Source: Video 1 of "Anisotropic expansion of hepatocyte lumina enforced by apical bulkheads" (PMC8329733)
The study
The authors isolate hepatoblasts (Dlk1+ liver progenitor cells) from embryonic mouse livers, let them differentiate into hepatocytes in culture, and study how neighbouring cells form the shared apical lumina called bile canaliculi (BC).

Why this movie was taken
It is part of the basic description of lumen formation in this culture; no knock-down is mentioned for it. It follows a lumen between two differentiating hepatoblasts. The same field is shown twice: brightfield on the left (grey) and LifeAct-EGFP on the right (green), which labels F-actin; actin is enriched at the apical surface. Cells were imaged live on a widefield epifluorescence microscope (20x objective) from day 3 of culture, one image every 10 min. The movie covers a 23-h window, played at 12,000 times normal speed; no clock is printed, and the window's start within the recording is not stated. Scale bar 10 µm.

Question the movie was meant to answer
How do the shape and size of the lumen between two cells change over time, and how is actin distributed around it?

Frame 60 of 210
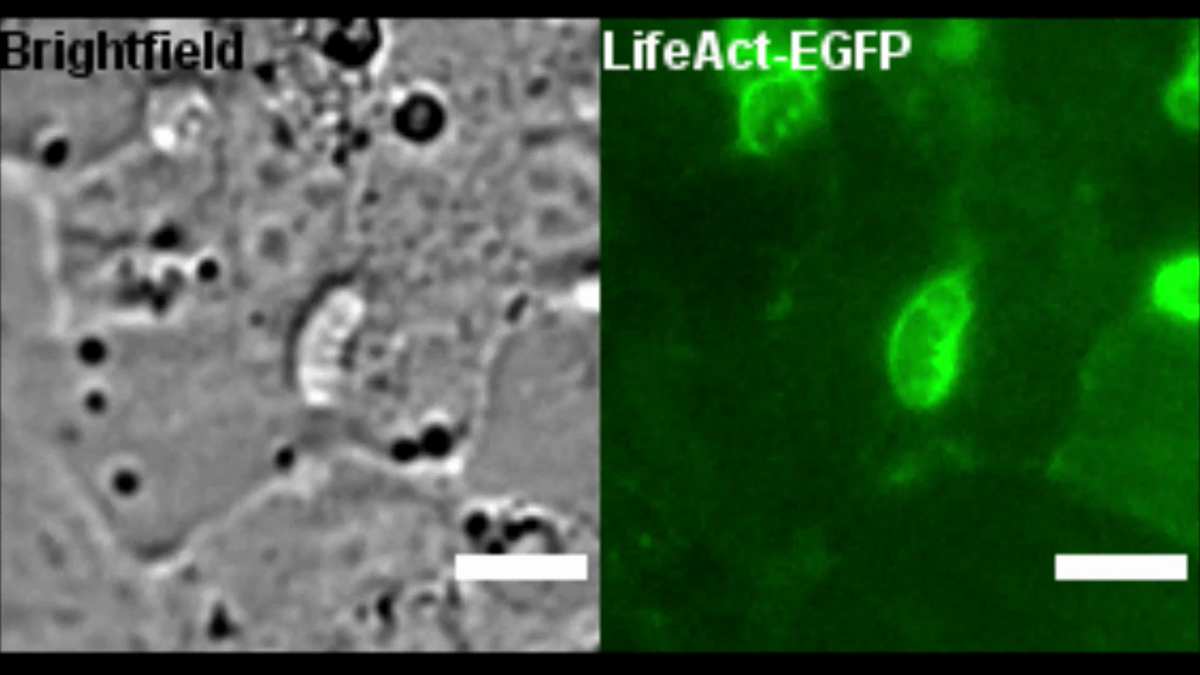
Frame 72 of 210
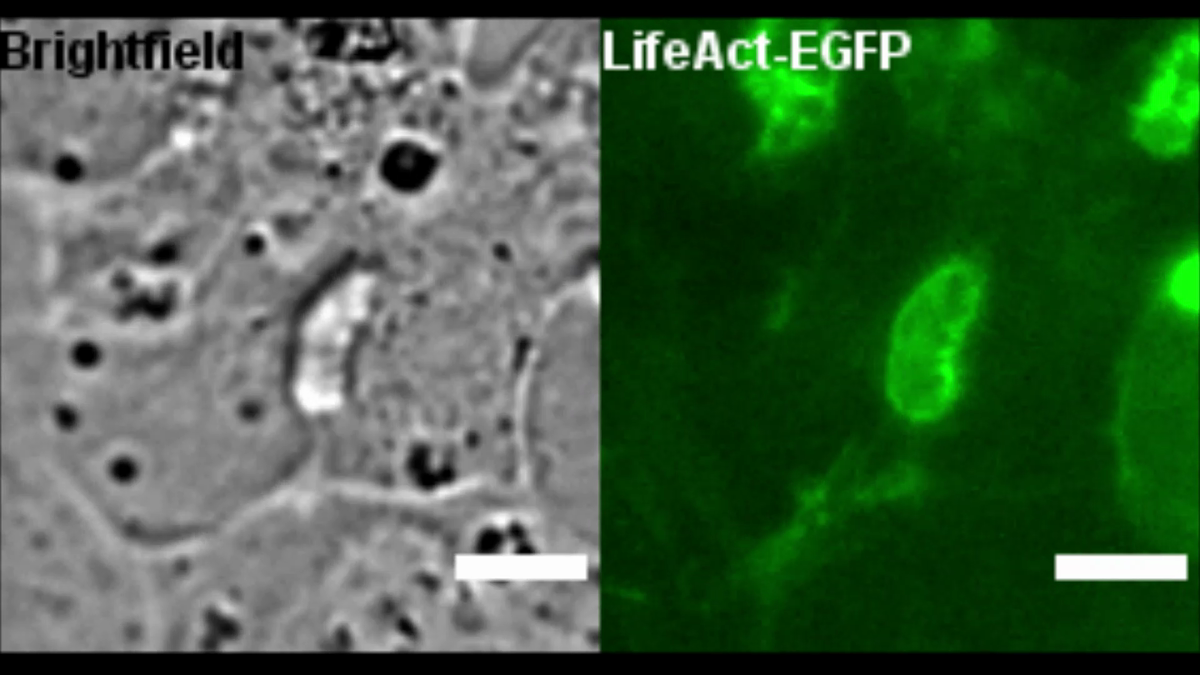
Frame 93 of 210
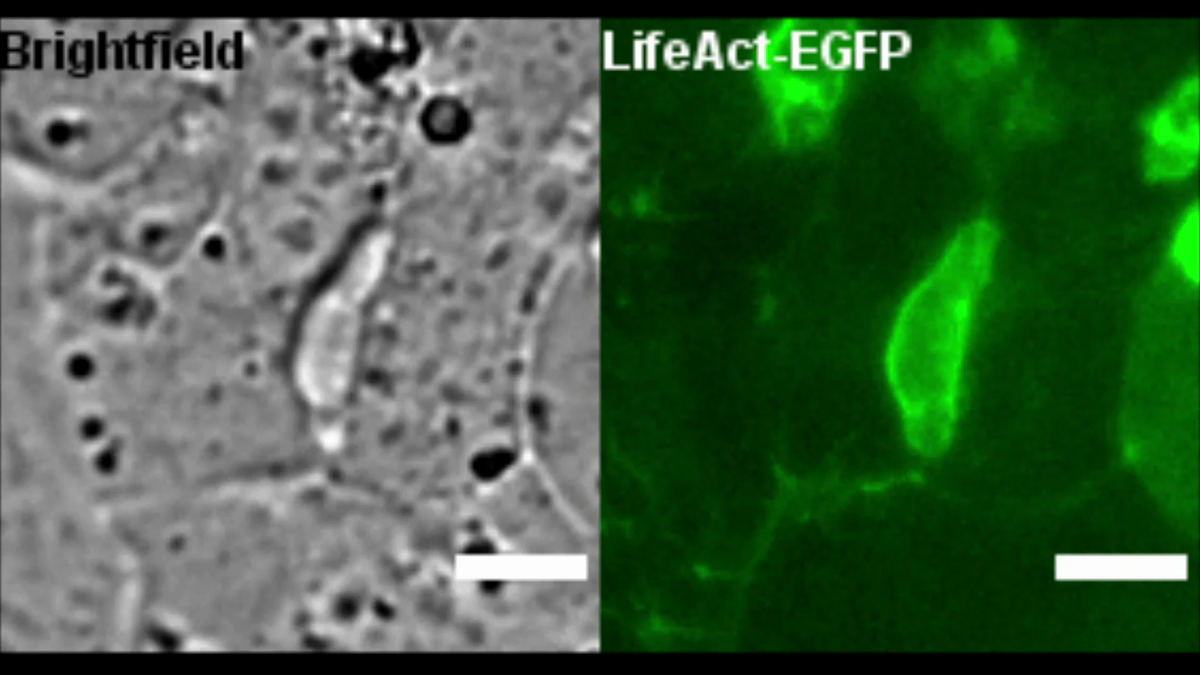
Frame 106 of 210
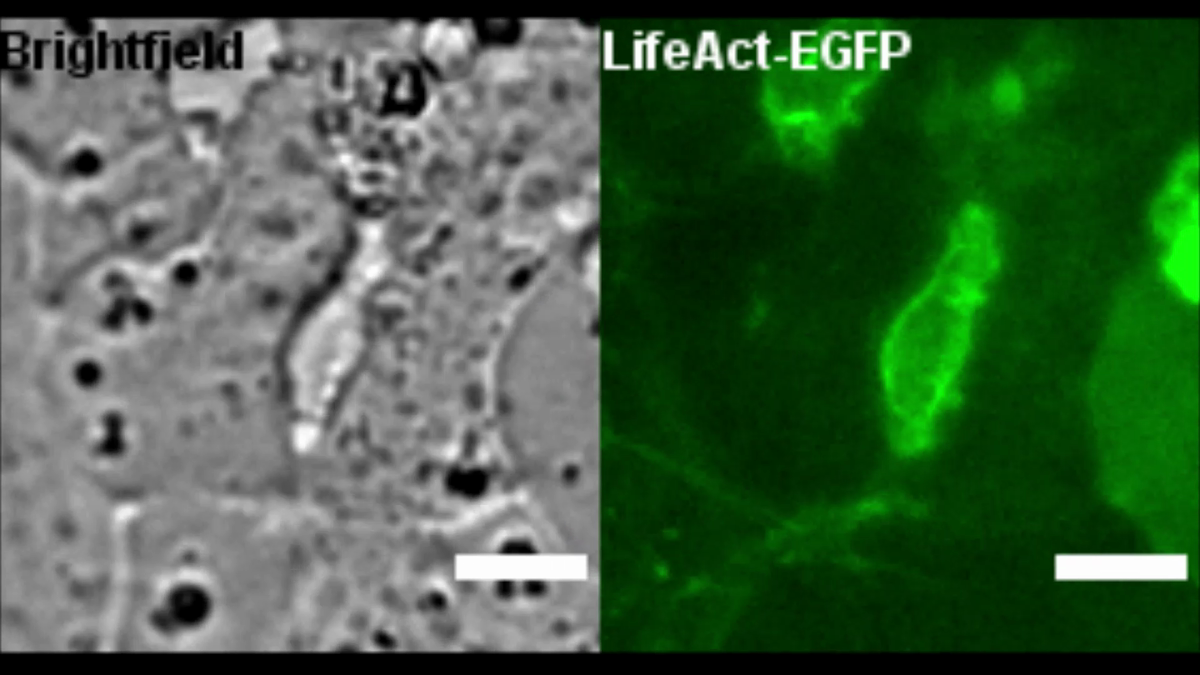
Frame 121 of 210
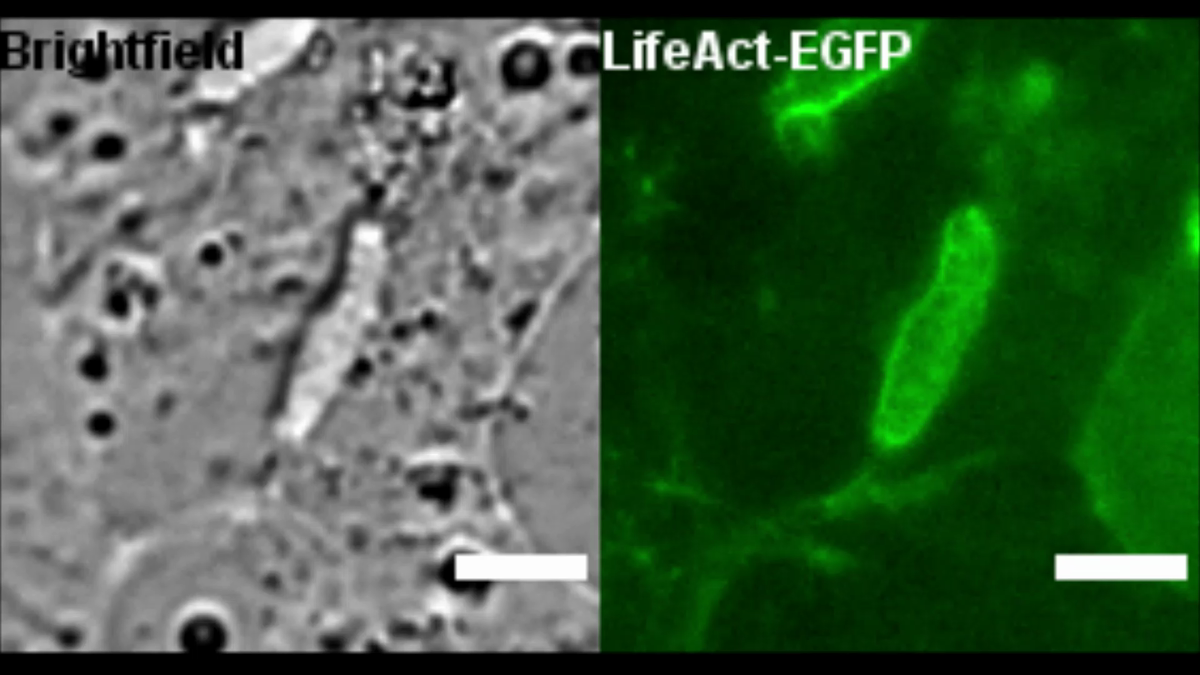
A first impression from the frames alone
The longest stretch of elongation happens with few full cross-ribs; the densest ribbing falls in the length plateau. Seen: the outline goes from about 9-10 to 18 µm between roughly frames 54 and 93 with a mostly continuous rim, short notches on one wall and few actin bars crossing the lumen. From about 130 to 172 the tube carries its densest loops, ribs and comb, yet length stays near 20 µm. Established: bulkheads in this type of culture bear load and their loss goes with even expansion. Inference: rib density may not set elongation rate. Ribs could be a response to resistance, excess apical membrane or rising tension, while the rim cortex or short partial folds restrain width during fast growth. Late elongation with ribs (195-204) shows the relation is not simply inverse. Full folds outside the focal plane could have been missed early.

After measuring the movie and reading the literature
One bile canaliculus lengthens before dense ribs appear
In one of four filmed liver-cell lumina, the longest steady stretch of lengthening happened while few actin ribs were visible and dense ribs appeared only after the length had levelled off; the other three lumina did not show this pattern.

The pattern is real in this lumen but was seen in 1 of 4 lumina measured, and its cause is untested. The replication test came out 0 of 3; stacks, pressure readouts and perturbations are not available here.

Hepatocytes share narrow lumina crossed by actin-rich folds, the apical bulkheads, which the source paper proposes enforce tubular growth. The first reader saw that in Video 1 the longest lengthening happens with few ribs. After removing repeated frames (140 unique images), the LifeAct outline goes from 10.4 to 20.4 µm between frames 51 and 99, at up to about 2.4 µm/h, with width nearly constant. Bars crossing the middle number 0.12-0.19 per µm at frames 58-97. From 99 to about 187 length stays at 20-23 µm, while bars rise to 0.27-0.33 per µm at 130-175. Within frames 49-172 rib density and rate are opposed (rho -0.73). The rim was sharper in the fast phase, so simple defocus is not the reason.

The relation is not a rule even in this movie. Over all frames rho is -0.34; early slow growth also has few bars; the quickest lengthening, near frame 195, occurs with ribs present, though the mask there partly joins a hazy patch. Interior texture does not follow rate. Ribs were fewer, not absent, early: notches line the right wall and complete bars cross at 28-44. The plateau starts before the dense ribs, so dense ribs did not start it. By eye, folds sit on the concave side of the bent tube, right early and left late, so buckling is an alternative to a load response.

Three further lumina in Videos 2 and 4 give rho -0.22, -0.35 and +0.30, none distinguishable from shifted traces; one elongates while beaded. Those movies are coarser, so this is weak evidence.

The source paper says stripes appear early, keep a characteristic spacing, vanish at the bulge and return, and that new bulkheads accompany elongation. Fig. 1d skips the sparsely ribbed phase. The nearest opened paper, PMC9930133, shows bulkheads bear load and are commoner in unconnected canaliculi; PMC10481669 shows accumulation on obstruction. What is left as new is a time order in one living lumen.

My reading: timing seen, mechanism inferred. Lumen area dipped slightly when ribs first rose, which does not favour a simple pressure response. Ribs outside the imaged plane remain the main gap, since EM shows bulkheads missing from some sections. Confocal stacks with ZO-1 across many lumina would decide.

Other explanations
The rivals overlap and their likelihoods are not exclusive.
1. Coincidence of two long phases in one autocorrelated trace, about 50%. For: 0 of 3 other lumina repeat it; whole-movie rho falls to -0.34. Against: the two phases are long and clear.
2. Bulkheads present early but out of plane or too thin, about 35% as a substantial contributor. For: single widefield view; the paper's EM shows bulkheads start from top or bottom and are not visible in every section; right-wall notches early. Against: rim sharper in the fast phase, and the brightfield lumen looks mostly smooth at 72-102. Not tested in 3D.
3. Lumen ran out of contact, about 35% for the plateau. For: the paper says lumina elongate until they span the contact; by frames 93-102 the lower tip is near the three-cell border. Against: a gap of roughly 2.5-6 µm, by eye, remains at the bottom.
4. Buckling of spare membrane on the inner side of a bend, about 40%. For: by eye, notches lie on the concave side at 48-78 (right) and ribs on the concave side at about 144-172 (left). Against: curvature was not measured.
5. Duplicate frames or display scaling: excluded as the cause by uniform 3:2 repetition and intensity-normalised counts.

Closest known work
PMC9930133 (opened, passages; nearest): same culture type; bulkheads are under tension, persist at high pressure, roughly double the pressure held, and their frequency anticorrelates with network connectivity between E15.5 and E18.5. Same: ribs go with closed, loaded lumina. Left as new: the time order of ribs and lengthening within one living lumen, n=1.
PMC8329733 (source, opened): same lumen; links stripes to elongation and shape; rib density against rate not plotted in what I read.
PMC10481669 (opened, passages): bulkheads accumulate after bile flow obstruction in adult liver; fixed tissue and disease, not lumen birth.
PMC11607689 (abstract only): anisotropic expansion needed for hepatocyte differentiation.
PMC8441857 (commentary): could not be opened.

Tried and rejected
Interior texture as a rib score: did not follow rate and varied with focus (rho about -0.57 with sharpness), so not relied on, but reported as against. First length masks leaked into the hazy patch at the upper end; replaced by a stricter mask. V2 first run with a wrong scale (10.8 instead of 9.0 px/µm), rerun in a check. The late jump from 22 to 33 µm (189-201) is partly mask joining and bulge recovery, so its rate is unsafe, but it counts against an inverse rule. Not run: the rib detector on the ribless Rab35 lumen, so its false-positive floor is unknown; measurement of curvature. Positive check only: counts rise where loops are plainly visible at 130-160.

